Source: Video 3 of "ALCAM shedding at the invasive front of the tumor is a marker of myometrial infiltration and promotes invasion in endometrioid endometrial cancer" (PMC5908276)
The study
The authors examine ALCAM in patient tumours, uterine aspirates, mice and cultured cells. In culture they use Hec1A-ETV5, a human endometrial cancer line overexpressing the transcription factor ETV5, an established model of invasion. They transfect it transiently with full-length ALCAM, ALCAM lacking its cytoplasmic tail, or the mCherry vector alone, and compare behaviour.

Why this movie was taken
It is one of three movies, one per construct, of cell aggregates placed on glass patterned with fibronectin-coated stripes (200 µm wide), an assay of competition between cell-cell and cell-substrate adhesion. From the file order this should be the mCherry-only control, but no label in the frames confirms it. Imaging is bright field with a 10x objective, so mCherry is not visible and no colour reports a marker. Single panel, 40 frames; recording is stated as 36 h. Frame interval not stated; no clock or scale bar is printed.

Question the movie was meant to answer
What does the aggregate do on the stripe over time, and how do its cells move and relate to one another?

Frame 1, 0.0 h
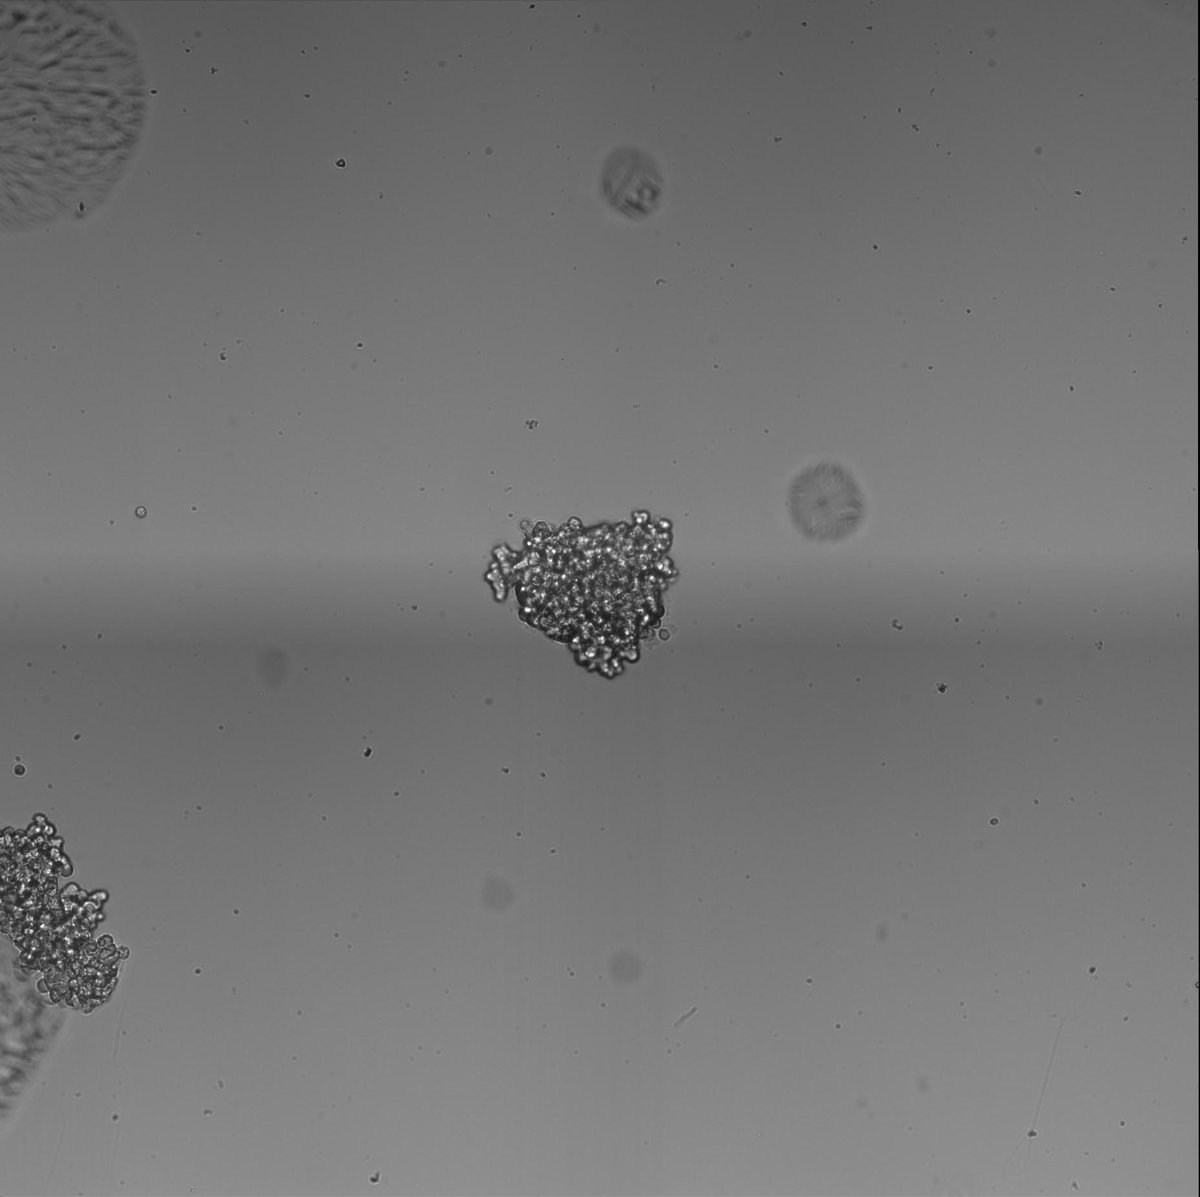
The system is a clump of human endometrial cancer cells, Hec1A-ETV5, set down on glass where fibronectin stripes offer a foothold. Two kinds of adhesion compete here. Cadherins and ALCAM hold neighbouring cells together, while integrins bind fibronectin and let the actin cytoskeleton pull cells outward. In other work, ALCAM binds ALCAM on the next cell, and ezrin and syntenin-1 link its cytoplasmic tail to the cytoskeleton (PMC8533996). If cell-substrate adhesion wins, the aggregate should flatten and spread along the stripe, as a cohesive sheet if junctions hold or as scattered cells if they fail. If this is the mCherry control, as the file order suggests, it shows the balance set by the line's own ALCAM and other adhesion molecules.

For now cell-cell contact dominates. The cells of the central aggregate remain rounded and piled several layers deep, so the mass scatters light and looks dark and granular. Its knobbly, irregular outline, with a small lobe attached at one side, suggests contacts that have not compacted into a smooth spheroid. No broad lamella is out on the glass; at most a faint veil beside the lower flank, next to one loose round cell, hints that the first cells are flattening. A second, lobed aggregate at the field's edge is in the same unspread state. The stripe itself is invisible, so only later cell behaviour can reveal its borders.

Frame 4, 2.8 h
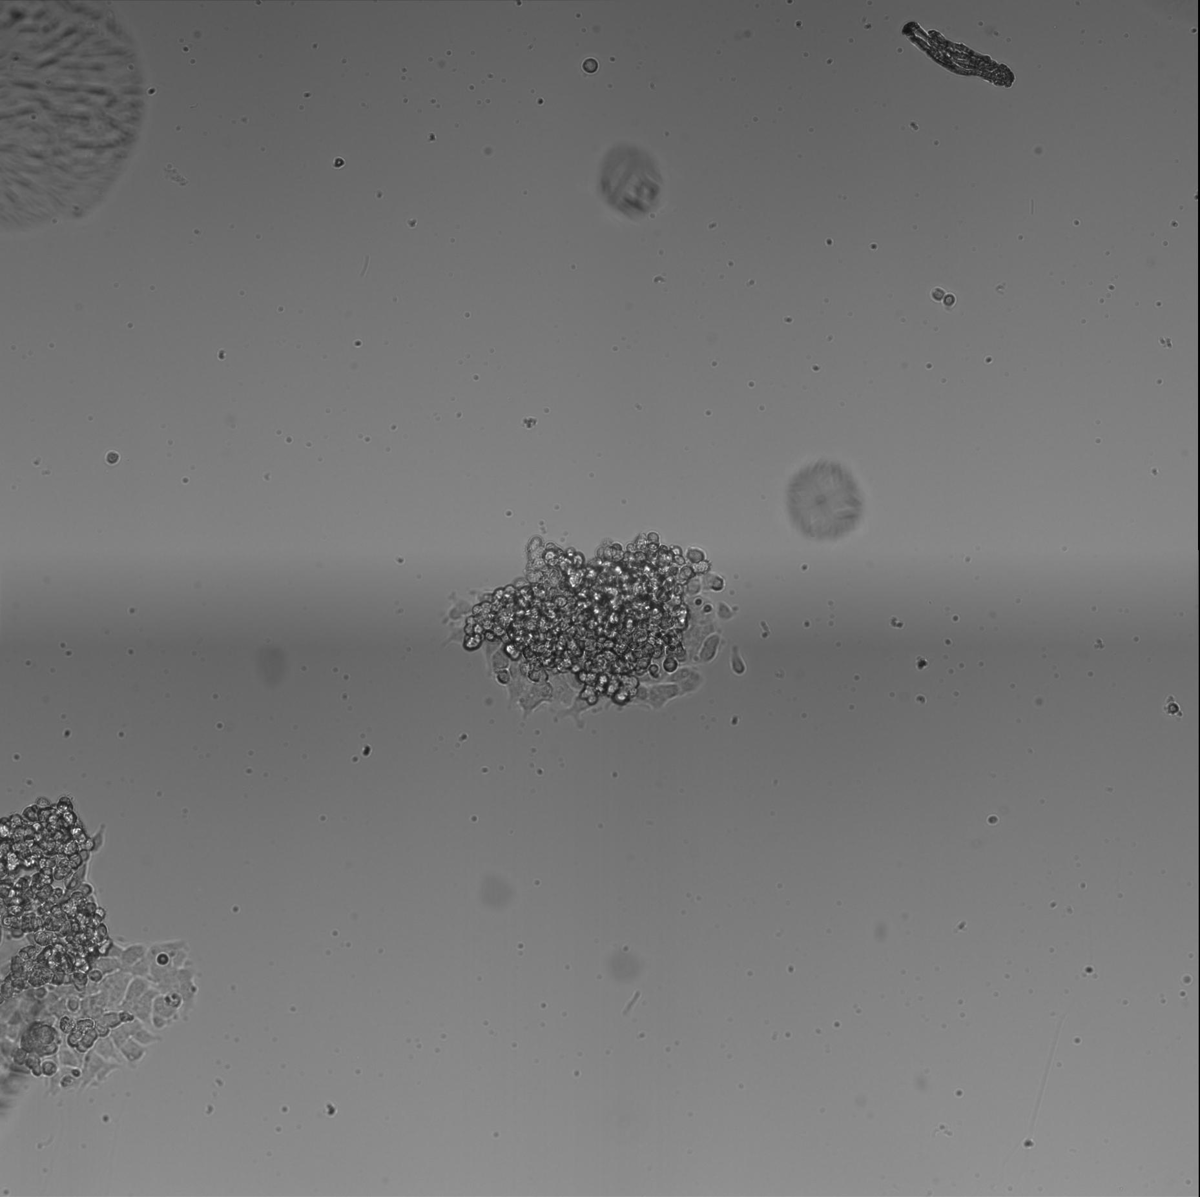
Cell-substrate adhesion has begun to win at the base of the aggregate, while cell-cell adhesion still holds the pile above. Within the first hour, thin lamellae push out from under its lower flank. By 2.8 h broad, flat cells fringe both ends and that flank, as expected if integrins engage fibronectin and actin polymerisation drives the edge outward. Cells probably flatten from the bottom layer, since the core remains rounded and multilayered. The small side lobe has merged into the main mass, so its cells can still rearrange.

The aggregate has lengthened by about half but widened much less, possibly because the stripe guides it, though the lobe's merging contributes. Along the lower flank the spreading cells remain in contact, but at one end several stand apart. The outermost was a loose round cell at 0.9 h, possibly the one that lay against the flank at 0 h, and it later spread and elongated. It may therefore have come off the aggregate still rounded rather than crawled out. The neighbouring aggregate spreads faster, as a largely continuous fan of flat cells.

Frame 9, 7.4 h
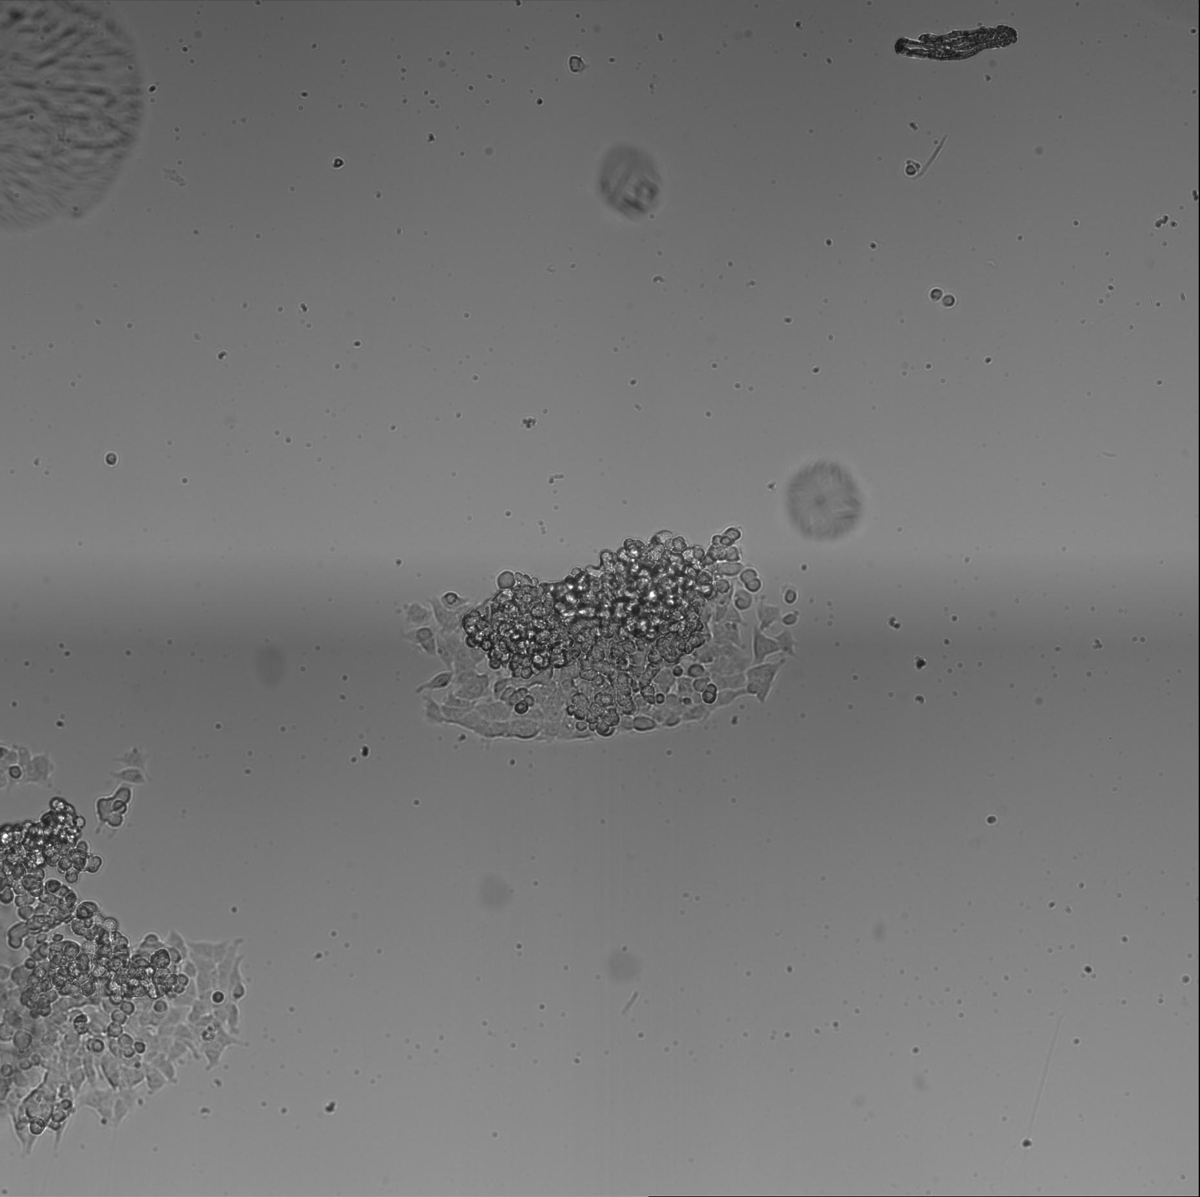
The aggregate is turning into a guided sheet, with spreading now directed mainly along its long axis. The lower flank advances until about 4.6 h, then nearly stops, and its cells align into a smooth, continuous margin while both ends keep advancing. The margin probably marks the fibronectin border, where integrins lose their ligand. A contractile actin cable shared between edge cells could also smooth it. The upper flank stays rounded, without broad lamellae, perhaps because it overhangs uncoated glass.

Cell-cell adhesion holds the margin together but is weaker at the ends, where angular, protrusive cells lead and some stand apart. Flat cells now surround a core that is still piled up but thinning at its lower side, so upper cells are probably joining the sheet.

The neighbour no longer clearly spreads faster: its fan advances about as far as the central aggregate's ends. Gaps open in its pile, and a small cell group pulls free by 5.5 h, so traction can locally overcome cohesion. Its rounded middle may span uncoated glass between two stripes.

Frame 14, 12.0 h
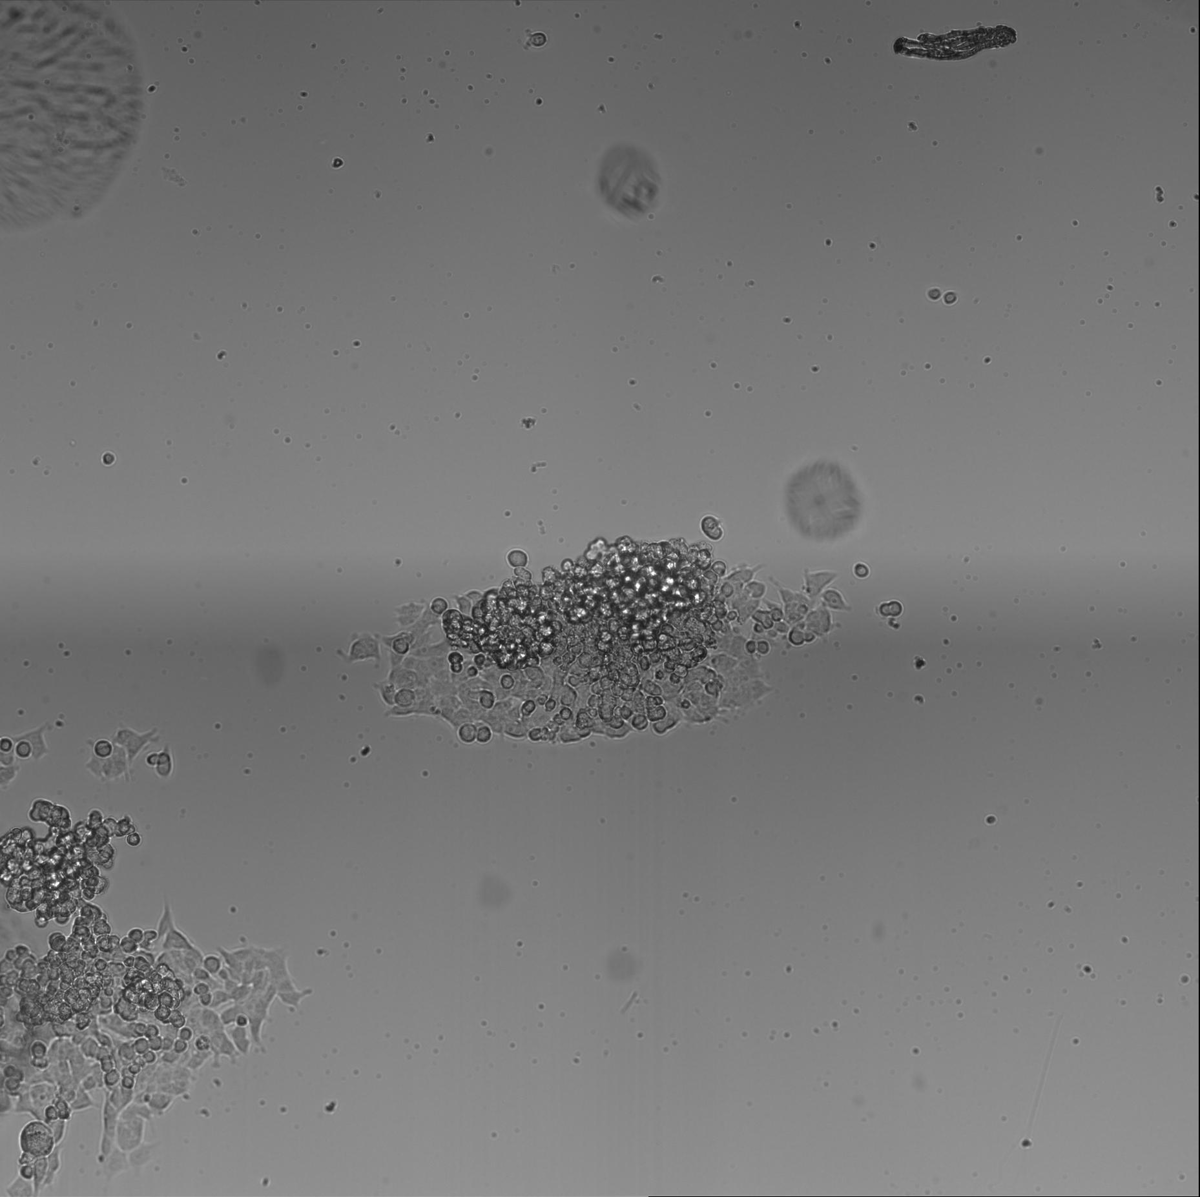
The sheet keeps extending along one axis while its lower flank stays put. Both ends advance, but the lower margin holds its line even though rounded cells, in place of the smooth edge cells, now bead along it. That favours a substrate border over an actin cable as the main restraint. The rounded cells could be dividing or could have come down from the pile; bright field cannot tell. The core remains multilayered, so cohesion still resists full flattening. At the ends cohesion is weaker: flat, angular cells lead with gaps between them, and two round bodies lie beyond one end, unspread.

In the neighbour, the freed group and the pile briefly rejoin through a chain of cells at 9.2–10.2 h, then part by 11.1 h, leaving chain cells flattened into the group. The middle rounds up on a narrow neck, which is slightly thicker by 12.0 h. The middle therefore probably sits over uncoated glass, where cohesion and contractility win, while traction on either side pulls contacts apart. The fan is less confined: below it, pointed strands of cells reach out across the stripe's axis, near faint lines visible there from the start. These lines may be tracks of adhesive residue.

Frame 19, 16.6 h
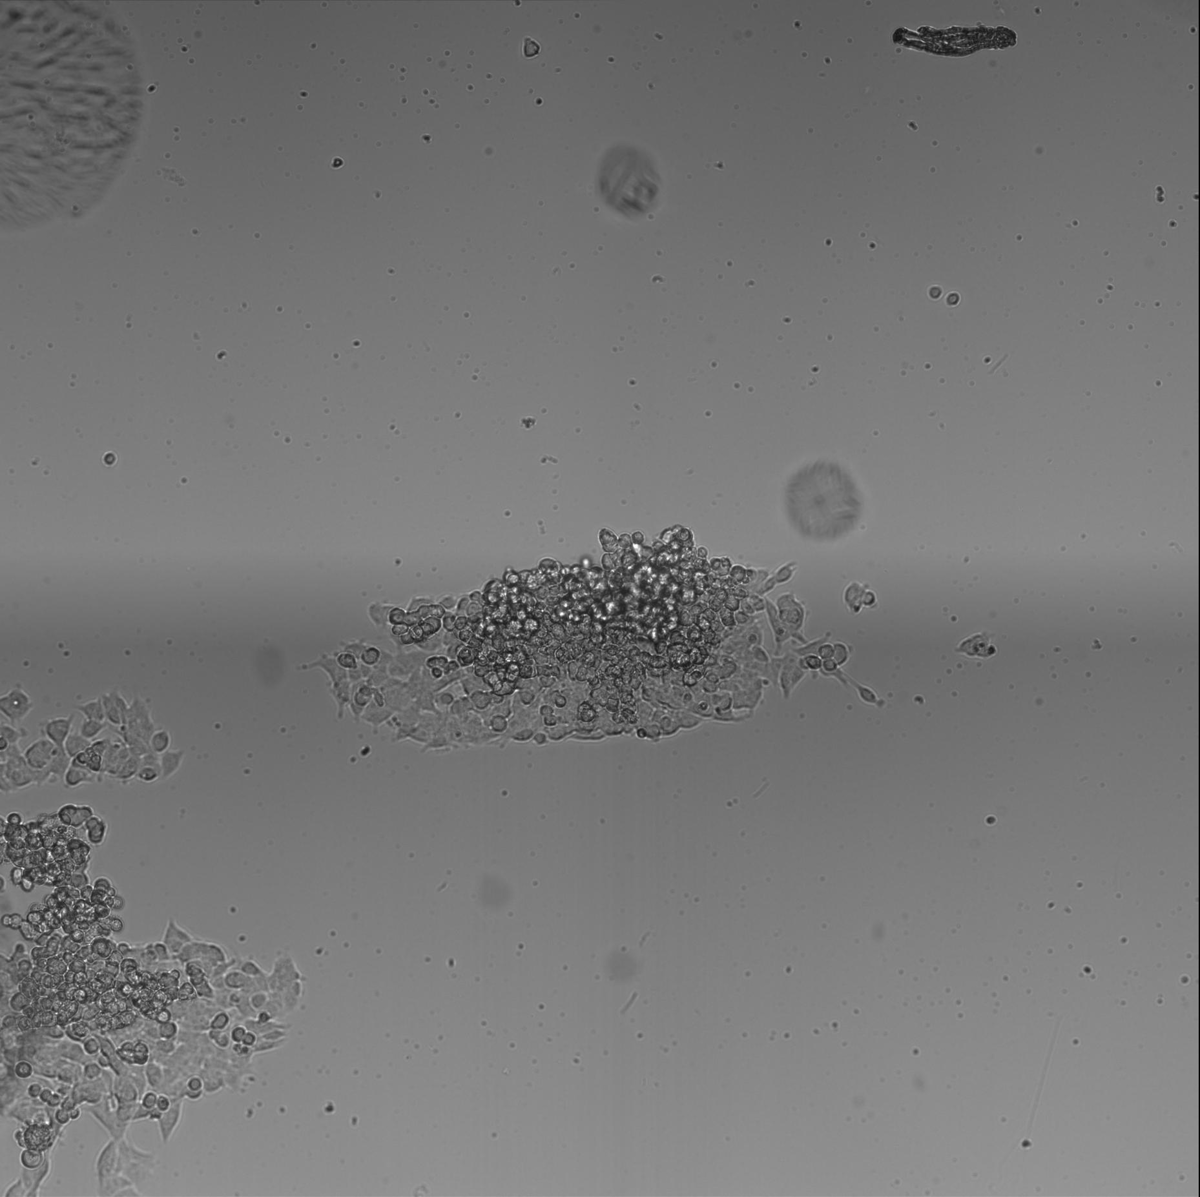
Adhesion to the substrate now also draws in cells outside the main sheets. One of the two bodies that lay unspread beyond the central aggregate flattens by about 14 h and crawls away along its long axis, covering roughly half a stripe's width in under 3 h. Fibronectin therefore probably continues ahead, and single cells can migrate without neighbours. At that end the continuous sheet barely advances while loose, elongated cells stand off it. The opposite end advances modestly, with flat cells still largely in contact. The lower margin holds, and most of its beaded cells give way to flat ones, so that rounding was temporary. A short cell chain that projects from the upper flank is drawn back by 15.7 h, consistent with cohesion over poorly adhesive glass.

In the neighbour, cells bridge the pile and freed group from 12.9 to 14.8 h, then separate by 15.7 h. The group gains cells and becomes a compact flat patch, probably because bridging cells joined it. The pile draws back for now and broadens its contact with the fan, whose front has stalled. Below the fan the strands lengthen straight across the stripe's axis, so the stripe does not hold every cell.

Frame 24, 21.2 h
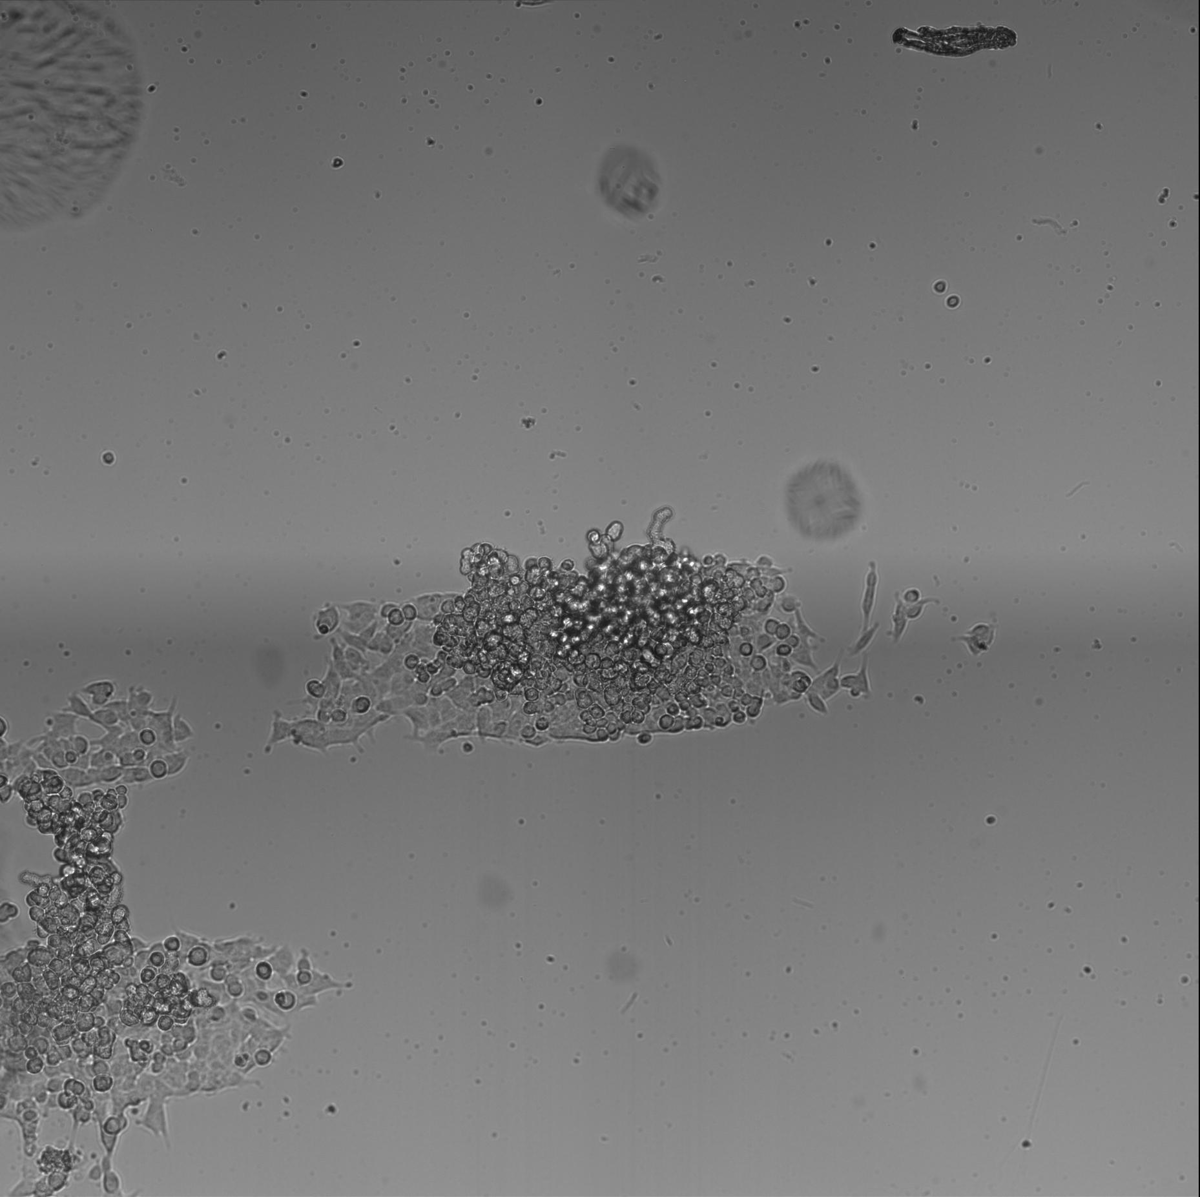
Traction and cohesion now act side by side: the stripe keeps drawing the sheet lengthwise, while cells off it hold to one another. At the end facing the neighbour, flat, still-touching cells move out along the line of the lower margin, which itself stays put, supporting a fibronectin border there. The opposite end sheds more spindle-shaped cells, some lying across the stripe's axis, so individual motility is not always guided forward; the lone cell beyond ends with little net advance. The core remains piled up, and short finger-like chains from its upper flank gain no foothold.

In the neighbour, the pile stretches back toward the freed patch. By 18.5 h a few of its cells reach the patch while its link to the fan thins to a neck; the contact shifts along the patch at 19.4–20.3 h, and a thicker bridge of rounded cells spans the gap by 21.2 h. New junctions probably form as old ones thin. The patch and the central sheet have roughly aligned lower margins, so they may share a stripe. A few pointed cells carry the fan's front modestly forward. Beside the strands below it, a swollen clump breaks into granular fragments by 17.5 h, which suggests some cells die there.

